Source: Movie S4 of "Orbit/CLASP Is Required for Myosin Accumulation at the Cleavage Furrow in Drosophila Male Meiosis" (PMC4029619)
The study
The authors film living primary spermatocytes from adult fly testes, spread under mineral oil, and test which proteins and cytoskeletal structures contractile ring components depend on in meiotic cytokinesis.

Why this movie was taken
It tests the role of centralspindlin, a complex of RacGAP50C and the kinesin-6 Pav (Pavarotti). The cell expresses dsRNA against pav in spermatocytes; immunoblotting of testis extracts gave Pav at about 0.55 of wild type. Green shows microtubules (tubulin); red shows myosin II through its light chain (MLC, called Sqh). The movie caption says GFP-tubulin and mRFP-MLC, but the figure legend says RFP-tubulin and GFP-Sqh in swapped display colours, so the tags are uncertain. Single merged panel, fluorescence microscope with CCD camera, meiosis I. Methods give one image pair per 30 s; no clock or scale bar is visible in the supplied frames. Several cells are in view; which one the figure uses is not stated.

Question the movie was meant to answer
How do myosin II distribution and cell shape behave over time during meiotic division when Pav is depleted?

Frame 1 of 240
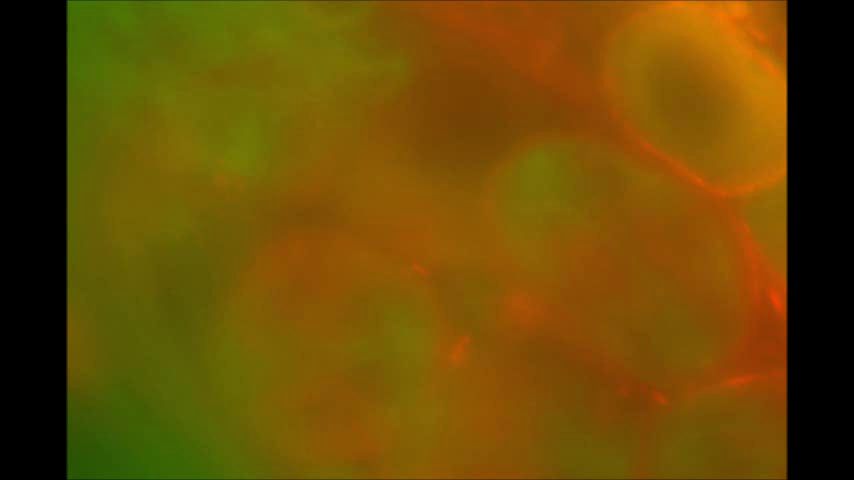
These are primary spermatocytes, large round germ cells that divide in interconnected cysts and are preparing for or entering meiosis I. In a normal division, two asters set up a bipolar spindle. After anaphase, microtubules reaching the equatorial cortex and bundling between the separating chromosomes help position a band of myosin II there, and the actomyosin ring constricts the cell. It does not cut the daughters apart: in this germline the ring stops and the cells stay joined by a ring canal [PMC8870657]. Centralspindlin, made of the kinesin-6 Pav and RacGAP50C, bundles those antiparallel microtubules and, in other cells, helps activate Rho through Pebble/Ect2. Here Pav is only partly depleted, to about half in testis extract, so the test is whether myosin still gathers at the equator, stays there and furrows the cell.

At this point no cell shows an equatorial myosin band or furrow. Myosin II marks cell borders, most strongly where neighbours meet, with a few bright patches that may belong to intercellular junctions or to surrounding cyst cells. In the central spermatocyte, tubulin is concentrated in a diffuse patch near one end, probably an aster, and its neighbour toward the lower left has a similar, weaker patch. Out-of-focus haze hides individual microtubules and chromosomes are unlabelled, so the exact stage is uncertain, but the rounded outlines fit a cell before cytokinesis.

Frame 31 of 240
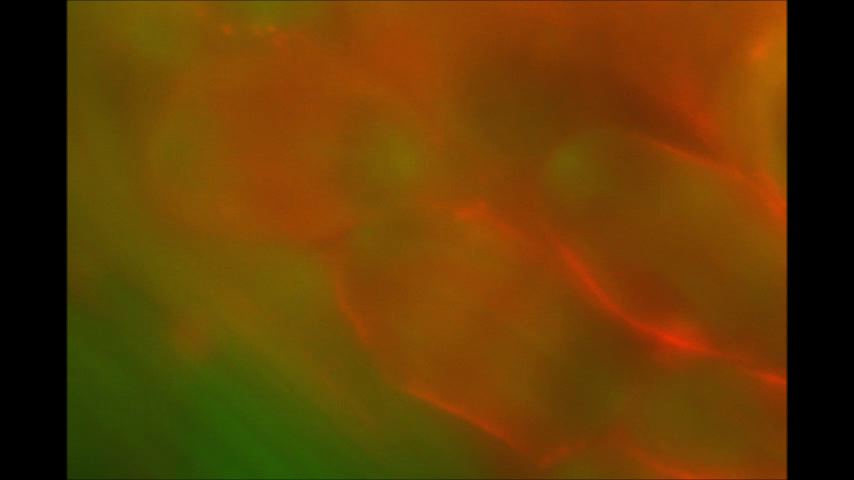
Myosin II now lines the flanks of the central spermatocyte, but no cell has formed a narrow equatorial band or a furrow. Within the first third of the interval, myosin sharpened along both flanks and around the far end, while the cortex over the tubulin-rich pole stayed weak. In other cells, asters reduce contractility at the nearby cortex, and that may contribute here. However, focus shifted at the same time, and neighbouring membranes lie against these flanks, so the gain cannot all be called recruitment. The brightest spot, on the lower flank, probably marks a cell junction rather than a forming ring.

The tubulin patch became a compact focus, which supports its being an aster. The neighbouring spermatocyte shows one clear focus and a fainter patch opposite, probably a bipolar spindle. The central cell's upper flank has flattened, but without an indentation. The cells shift together in steps, so this is drift rather than division movement, and Pav's effect on furrowing remains untested.

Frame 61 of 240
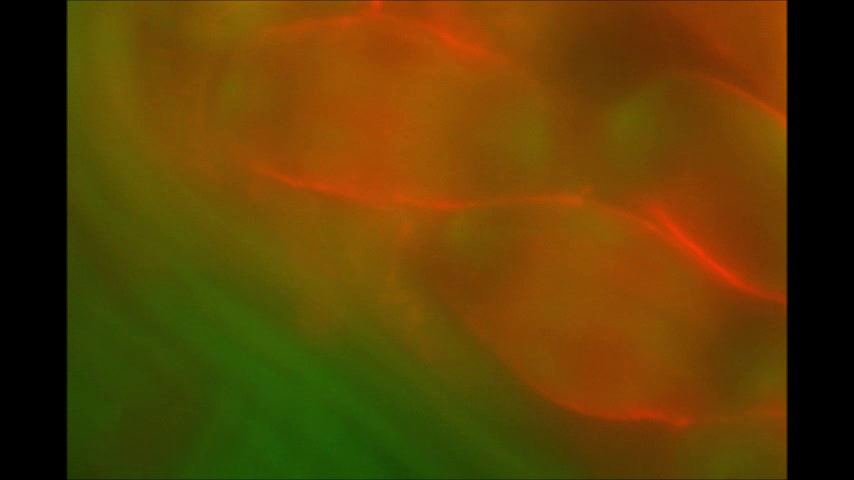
The spermatocyte with two tubulin foci is lengthening as its poles move apart, probably entering anaphase. It has changed from nearly round to oval, and both foci now sit near opposite ends, strengthening the earlier bipolar-spindle reading. Part of this could come from focus, but the spacing grows stepwise. Images appear to repeat in blocks, so frame count does not give elapsed time.

Myosin II now lines both long sides of this cell while the pole cortex stays weak, so it can accumulate away from the asters when Pav is reduced. It forms a broad zone, with no tight equatorial ring or ingression, which may be an early stage or poor focusing. The cell below shows a similar trend, losing myosin beside its upper pole while its lower flank stays lined.

The brightest border now splits into two lines, probably the cortices of two touching cells, so its strength cannot be assigned to the formerly central cell alone.

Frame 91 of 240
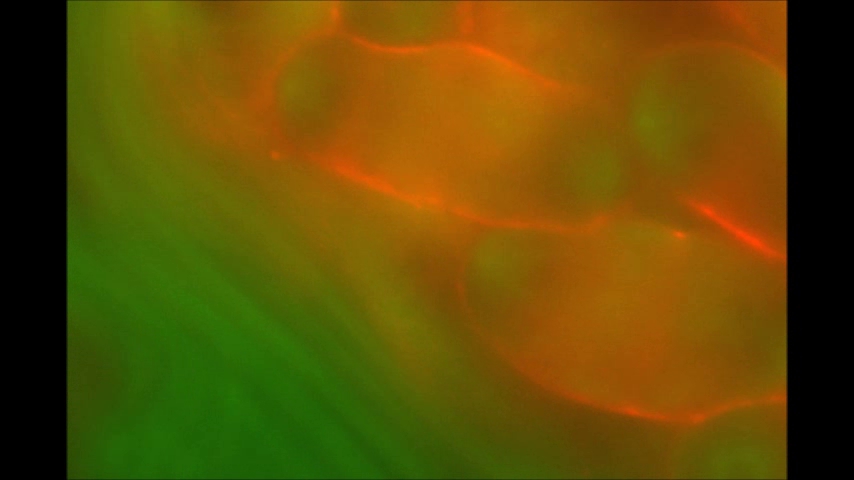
The upper spermatocyte with two asters seems to be reshaping in anaphase, but it is not yet furrowing. Its asters have become more distinct at opposite ends while their spacing is roughly unchanged, so the earlier separation has probably slowed. Between them, the streaky tubulin visible before has blended into an even haze, so no bundled interpolar microtubules can be made out. With less Pav to bundle them this would be expected, though the out-of-focus light here could hide thin bundles. The cell looks narrower across the middle, with myosin II still spread along both flanks. The strongest part of its lower flank extends from nearer one pole to the equator, and the cortex there is nearly straight. The upper flank has gradually become concave, but nearer one aster than midway between the poles and against a neighbour that came into view. Pressure from that cell is therefore as likely as ring constriction.

The two touching cortices have now parted, and the brightest myosin stays with the cell beyond the gap. This resolves the earlier doubt: that cell holds strong myosin on its flank, away from its aster. With Pav reduced, cortical myosin persists, but compaction into a ring is still not evident.

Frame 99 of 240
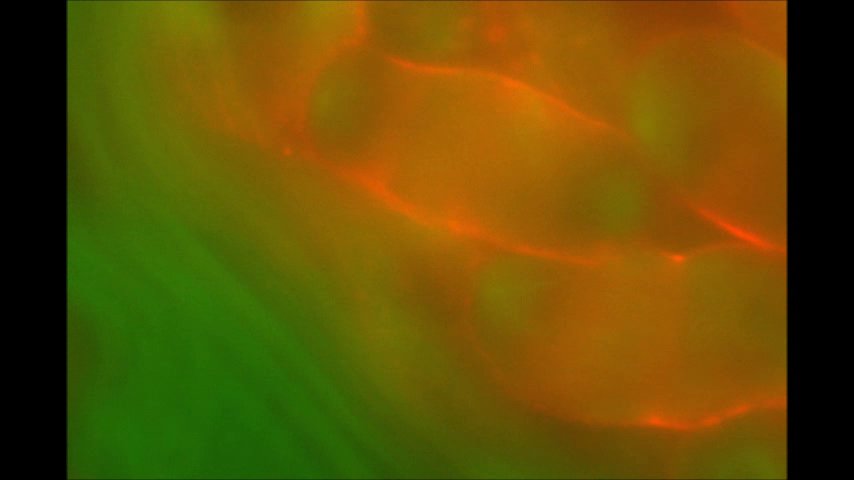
The upper spermatocyte still has not begun a convincing equatorial furrow. The dent in its upper flank, nearer one aster, has flattened out as the neighbour pressing there shifted, which favours passive deformation over ring constriction. Its asters keep about the same spacing, so spindle elongation has probably paused, and its width midway between them has barely changed. Myosin II still runs along both flanks in a broad, patchy zone rather than collecting into one narrow band.

The lower spermatocyte is the more interesting cell now. Its myosin has strengthened in a short stretch of the lower flank, while the cortex around its visible aster has become fainter. A bright point lies on the opposite flank, in a small notch. The two could be opposite sides of a forming ring, but the notch may simply be a junction between cells. The whole group shifted and changed focus in one step, so recruitment is not certain. A notch that deepens from both sides would settle it.

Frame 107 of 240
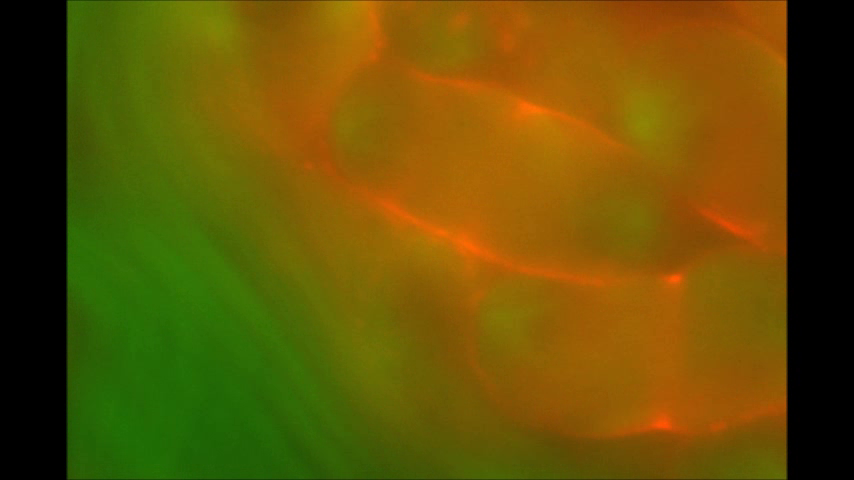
The upper spermatocyte now seems to be concentrating myosin II at its equator. Two patches, faint before, have brightened on opposite flanks, and a line between them crosses the spindle axis almost at right angles, about midway between the asters. Two touching junctions would be less likely to match the spindle this well, although a cell border meets the lower patch. Myosin still extends along both flanks and the distance between the patches has not shrunk, so this is probably early ring assembly without contraction. With Pav reduced, enough equatorial signal apparently remains to recruit myosin.

In the lower spermatocyte, the lower myosin stretch has shortened into a bright point opposite the upper one. Both sit in shallow notches, about 10% closer together, with a faint myosin band between them. This favours a ring starting to ingress. A border between two cells is less likely, because until recently this was one long cell with no line across it and with a myosin-poor zone at each end, like the zones around the upper cell's asters. The far zone, at the edge of view, probably surrounds its second pole. Everything changed in one step with a focus shift, so continued narrowing must decide.

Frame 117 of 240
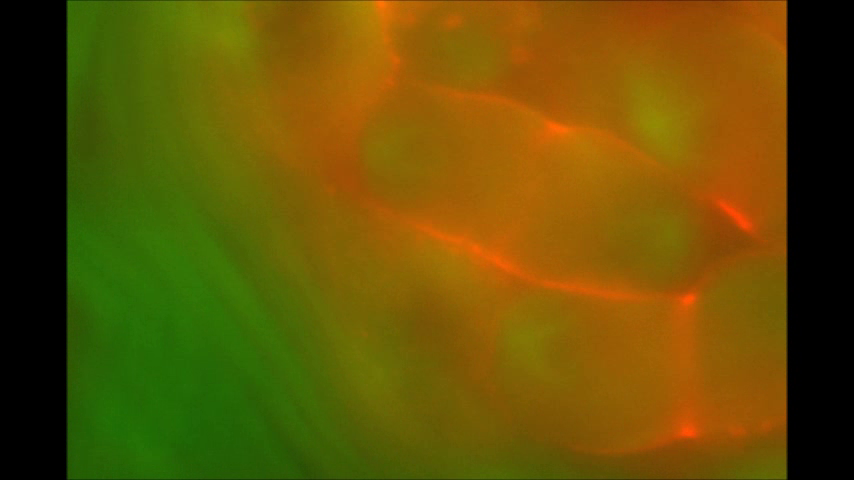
The lower spermatocyte now probably carries a real myosin ring that is just starting to constrict. A continuous myosin II band spans between its two bright points, as expected for a ring seen nearly edge-on, and the points have come about 9% closer. The band is brighter and narrower than before, while the cortex around the visible aster remains faint. The aster beyond the band is still not in clear view, so the reading remains provisional, but the far half does keep the myosin-poor zone expected around a pole.

In the upper spermatocyte, the upper myosin patch now sits in a small dip near mid-cell, with the cortex bulging toward one pole. The gap to the opposite patch is only about 5% smaller, within focus error. Its lower-flank myosin still forms a long stretch, so assembly looks less compact and less symmetrical. With Pav partly depleted, myosin recruitment evidently continues; slow or incomplete focusing into a ring could be the defect, but one more step of narrowing is needed to tell.

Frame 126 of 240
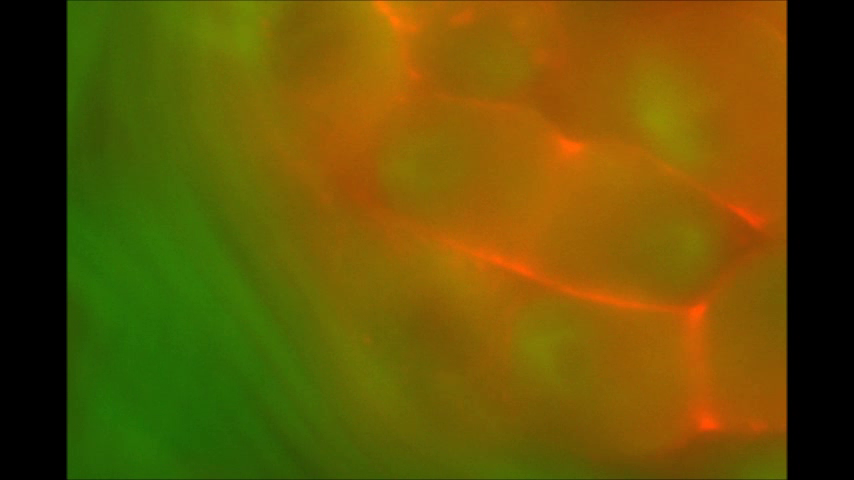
Both spermatocytes now appear to be furrowing, so with Pav reduced, myosin II can still assemble into a structure that contracts. After a stretch without change, the lower cell's two bright points come about 13% closer in one step, somewhat more than the earlier narrowing, while the band between them becomes brighter and thinner. A static border would not be expected to do this, so a constricting ring is now the stronger reading, although focus also shifted and the second aster is still unclear.

In the upper cell, the mid-cell dip has sharpened into a notch with strong myosin at its tip. A gap has opened outside it, so the cortex is probably being pulled inward rather than pressed by the neighbour. The distance to the opposite flank is down by roughly 10%, while aster spacing is unchanged. That flank remains nearly straight, with myosin spread along it, so ingression is one-sided. Weaker central-spindle signalling could explain this, but so could attachment to the cell below.

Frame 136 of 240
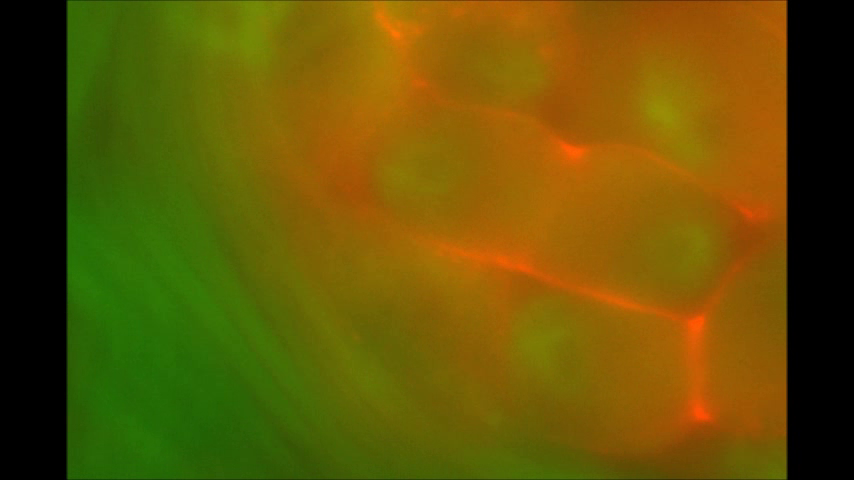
The lower spermatocyte is still constricting, and the continued narrowing makes a contracting myosin II ring much more likely than a static border. Its two bright points draw nearly 20% closer in one step, both moving inward by similar amounts, while the band between them becomes thinner and more even. Myosin is therefore probably compacting as the ring closes. So with Pav only partly depleted, this cell retains enough signalling to start furrowing and keep it going, although completion is untested and its second aster remains unclear.

The upper spermatocyte narrows much less at its notch, by roughly 5%, which focus alone could explain. Its lower flank has lost its outward bow and is now nearly straight, but myosin there still forms a long stretch. The straightening need not be the cell's own contraction: the ring below is drawing one end of this shared border downward, so the two cells are probably mechanically coupled. Its ingression still looks one-sided.

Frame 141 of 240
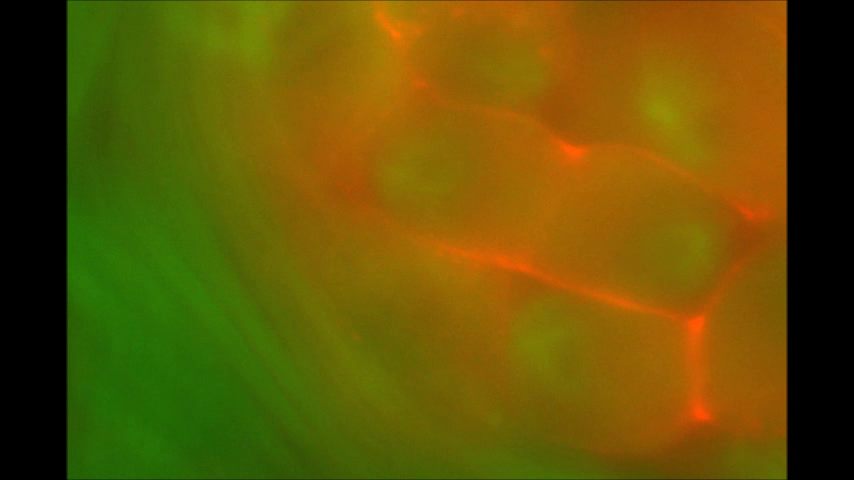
Neither spermatocyte visibly changes over this interval: the lower cell's two bright myosin II points keep the same spacing, the band between them is no thinner, and the upper cell's notch, nearly straight lower flank and asters all hold their positions. This is not evidence that the ring has stalled with Pav reduced, because the movie appears to repeat one exposure in blocks and little or no real time may have passed.

The lower cell's ring therefore remains partly closed, with myosin still continuous across it, and the upper cell's ingression remains one-sided. Whether the remaining Pav can support furrowing to completion is still open. Further narrowing at the next real step would favour sustained contraction, whereas a widening gap or fading band would suggest that the ring cannot be maintained.

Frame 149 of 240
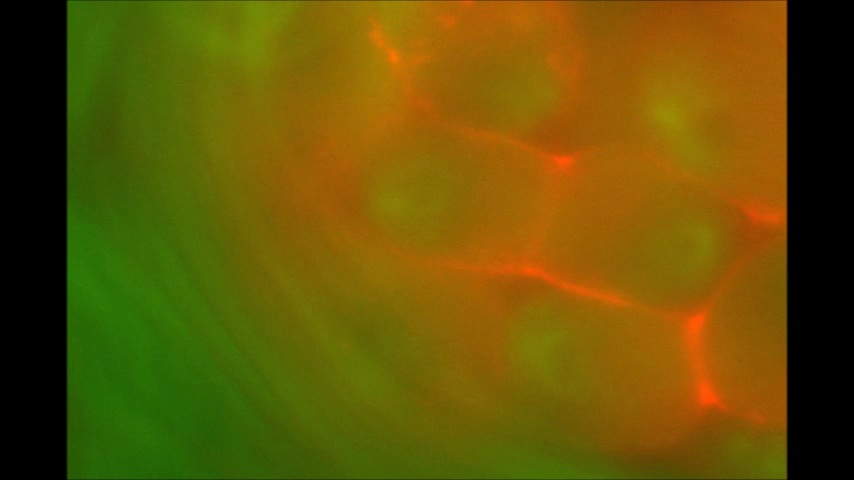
The upper spermatocyte is now furrowing from both sides, so the earlier one-sided reading needs updating: its second side seems to have been slow rather than absent. Its nearly straight lower flank has bent into an inward-pointing kink opposite the notch, as the cortex toward one pole bulges outward. Myosin II peaks at the kink, and a faint band now crosses the cell to the notch, as expected for a ring seen at a slant. The gap has narrowed by about 8%, modest but supported by the new shape.

The lower spermatocyte's bright points come roughly 15% closer in the same single step, so its earlier pause was not a stall. Mostly the lower point moved, and the band has curved around the rounded compartment beyond it, perhaps through pressure or unequal tethering.

With Pav partly depleted, both cells can still recruit and contract myosin. Uneven, delayed focusing fits weakened centralspindlin signalling, but without a control here that remains a guess.

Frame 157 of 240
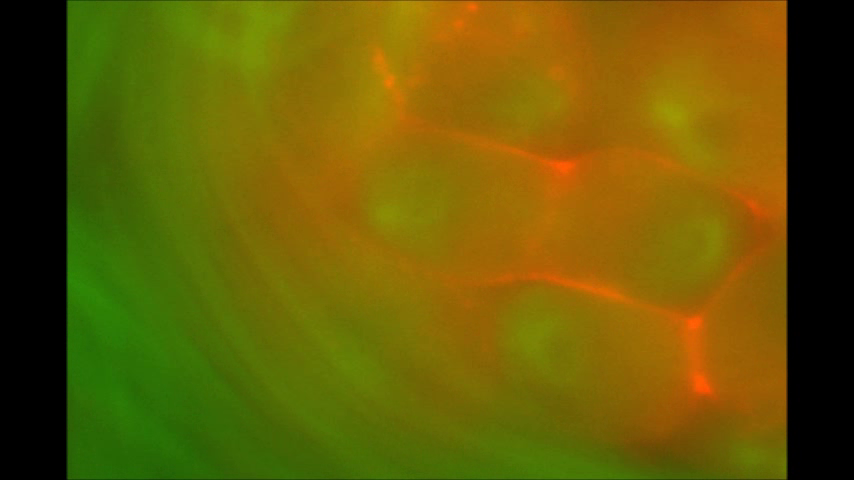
The lower spermatocyte's myosin II ring keeps contracting: its bright points come about 20% closer in one step, and the band between them straightens. They are now only about two fifths as far apart as when they first faced each other. As before, mostly the lower point moves, so ingression is unequal, probably because the upper point is anchored to the neighbouring cells. With Pav partly depleted, this ring shows no sign of stalling or breaking down, though whether it can hold at the small size of a normal ring canal is untested.

The upper spermatocyte does not narrow measurably. Its notch deepens slightly relative to the bulging cortex beside it and keeps a compact myosin focus, but the opposite kink has rounded into a smooth arch and lost its myosin peak. The strongest myosin there now lies off the equator, along the border shared with the lower cell, whose aster-bearing end fits under the arch. My earlier reading of furrowing from both sides was therefore too strong; pressure from below may have bent that flank. Only a faint, diffuse band crosses the cell, which suggests an incompletely focused ring, though focus contributes to its faintness.

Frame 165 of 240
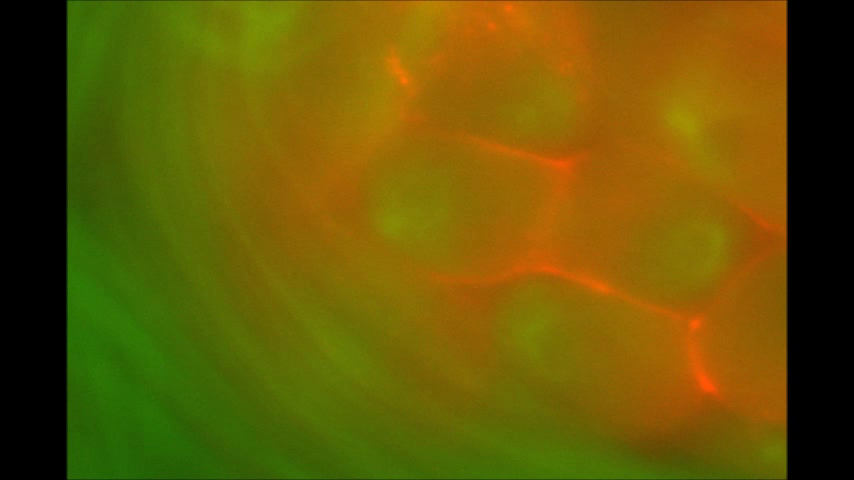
The upper spermatocyte is now probably contracting a ring after all. Its myosin II band has become clearer and runs continuously from the notch to the opposite flank, where the smooth arch has sharpened again into an inward point with myosin at the tip. The gap between them is about 8% smaller while aster spacing is nearly unchanged. The last note therefore gave too much weight to pressure from below; that may still help bend the flank, but it would not readily explain a sharper band. Much myosin remains off the equator along the shared border, so focusing still looks incomplete.

The lower spermatocyte's ring does not narrow this time. Its band bows toward the compartment with the visible aster, and its lower bright point smears along the band. Unequal pressure between the two halves or a tilt of the ring could do this. One step without narrowing does not show a stall, and with Pav only partly depleted, myosin remains continuous across the ring.

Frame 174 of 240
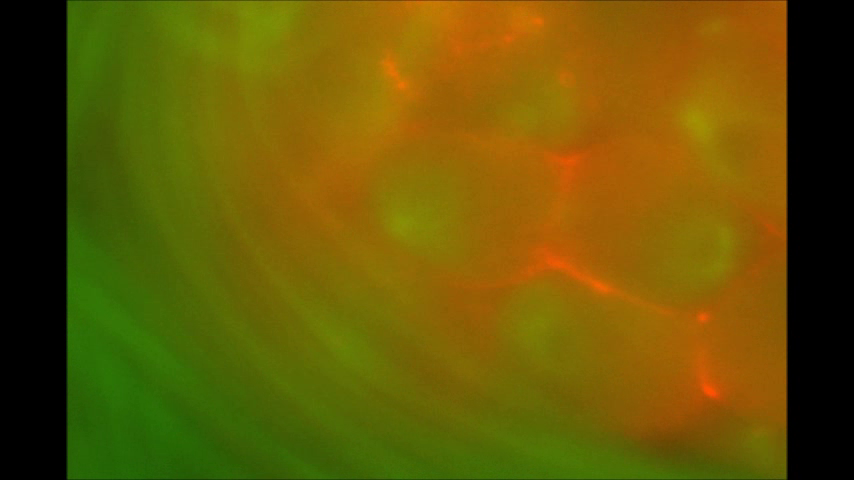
The upper spermatocyte's myosin II is becoming more focused at the furrow, although the ring is not closing measurably. Myosin on the upper flank leading from one pole to the notch has faded sharply, leaving a compact focus that now extends inward along the band. The opposite point has become a sharper V, and both halves look rounder beside the furrow. Loss from the neighbouring cortex with retention at the equator is probably compaction, though a focus shift could exaggerate it. The long stretch toward the other pole persists, so focusing is still lopsided.

The lower spermatocyte's ring has stopped narrowing for a second step: its bright points are about 15% farther apart, and the band has faded beside the upper one. That could be early relaxation of a ring weakened by Pav depletion, but tilt or focus could produce it too. My "no sign of stalling" reading is now less secure; renewed narrowing would restore it.

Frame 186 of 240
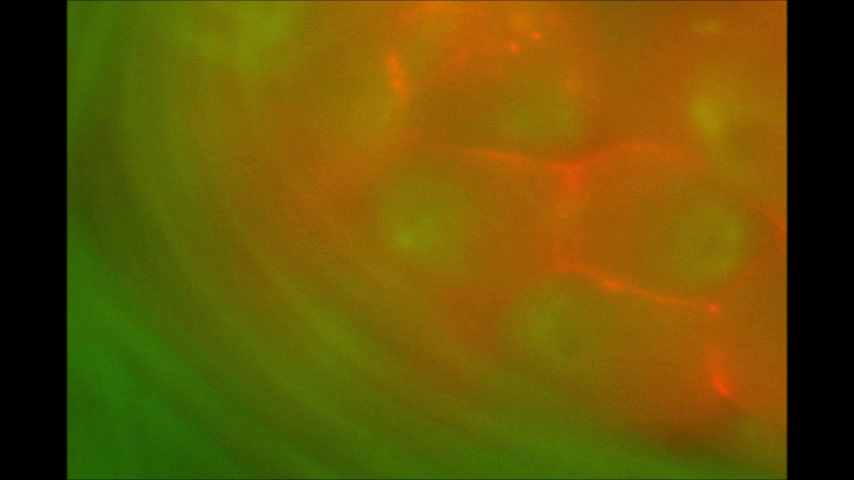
Neither spermatocyte's furrow makes clear progress here, and myosin II seems less tightly held in both. In the upper cell, the gap between notch and opposite flank is essentially unchanged, as is aster spacing. Myosin still extends inward from the notch, but the band fades and broadens toward the opposite side, where the sharp V has rounded and lost most of its myosin. Weak centralspindlin signalling could leave the ring poorly focused, though a tilted ring or a shifted focal plane could also blur it. Myosin has reappeared along the upper flank on both sides of the notch, so I was probably wrong to call its earlier fading compaction; focus explains it better.

The upper cell's tubulin also changes: at the pole beside the lower cell's ring, the arc-shaped aster now resolves into two foci. Its paired centrioles are probably coming apart, as fly spermatocytes normally begin to do in anaphase I [PMC8870657].

The lower cell's bright points have moved another 5–10% apart, the band has faded beside the upper one, and the lower one is more smeared. A third step without narrowing makes stalling or slow relaxation more plausible, but everything again changed in one step, so tilt remains possible. Its ring has not visibly disassembled.

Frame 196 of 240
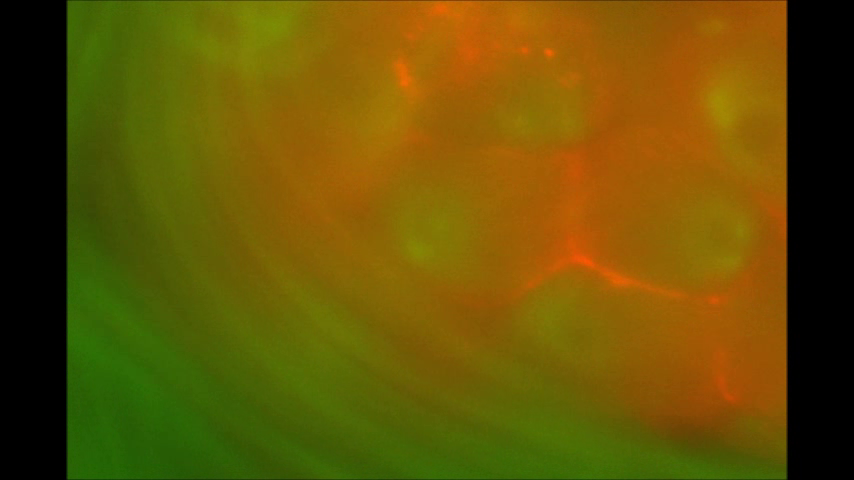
The upper spermatocyte keeps a myosin II band across its equator but narrows little, if at all. The point opposite the notch is a sharp V again, with strong myosin at its tip, and a broad, faint band runs from there to the notch, nearly at right angles to the spindle axis. The last note's suggestion that myosin was less tightly held there now looks wrong. The upper flank blurred in the same step, so focus probably explains both changes. The gap between notch and V is at most about 10% smaller, with the notch hard to place, and aster spacing is about the same. A furrow that stays this wide could reflect too little Pav, but elapsed time is unknown.

Both poles of this cell now show two tubulin foci, well apart at one and uneven in brightness at the other. Matching pairs at the two ends support separating centrosomes, so the cell has probably reached late meiosis I with a wide furrow.

The lower spermatocyte's ring looks weaker. Its bright points are about 20% farther apart, both have dimmed, and the band is nearly lost beside the upper one. A fourth step without narrowing makes relaxation more plausible than a brief pause, though the focus shift may account for some of the fading and widening.

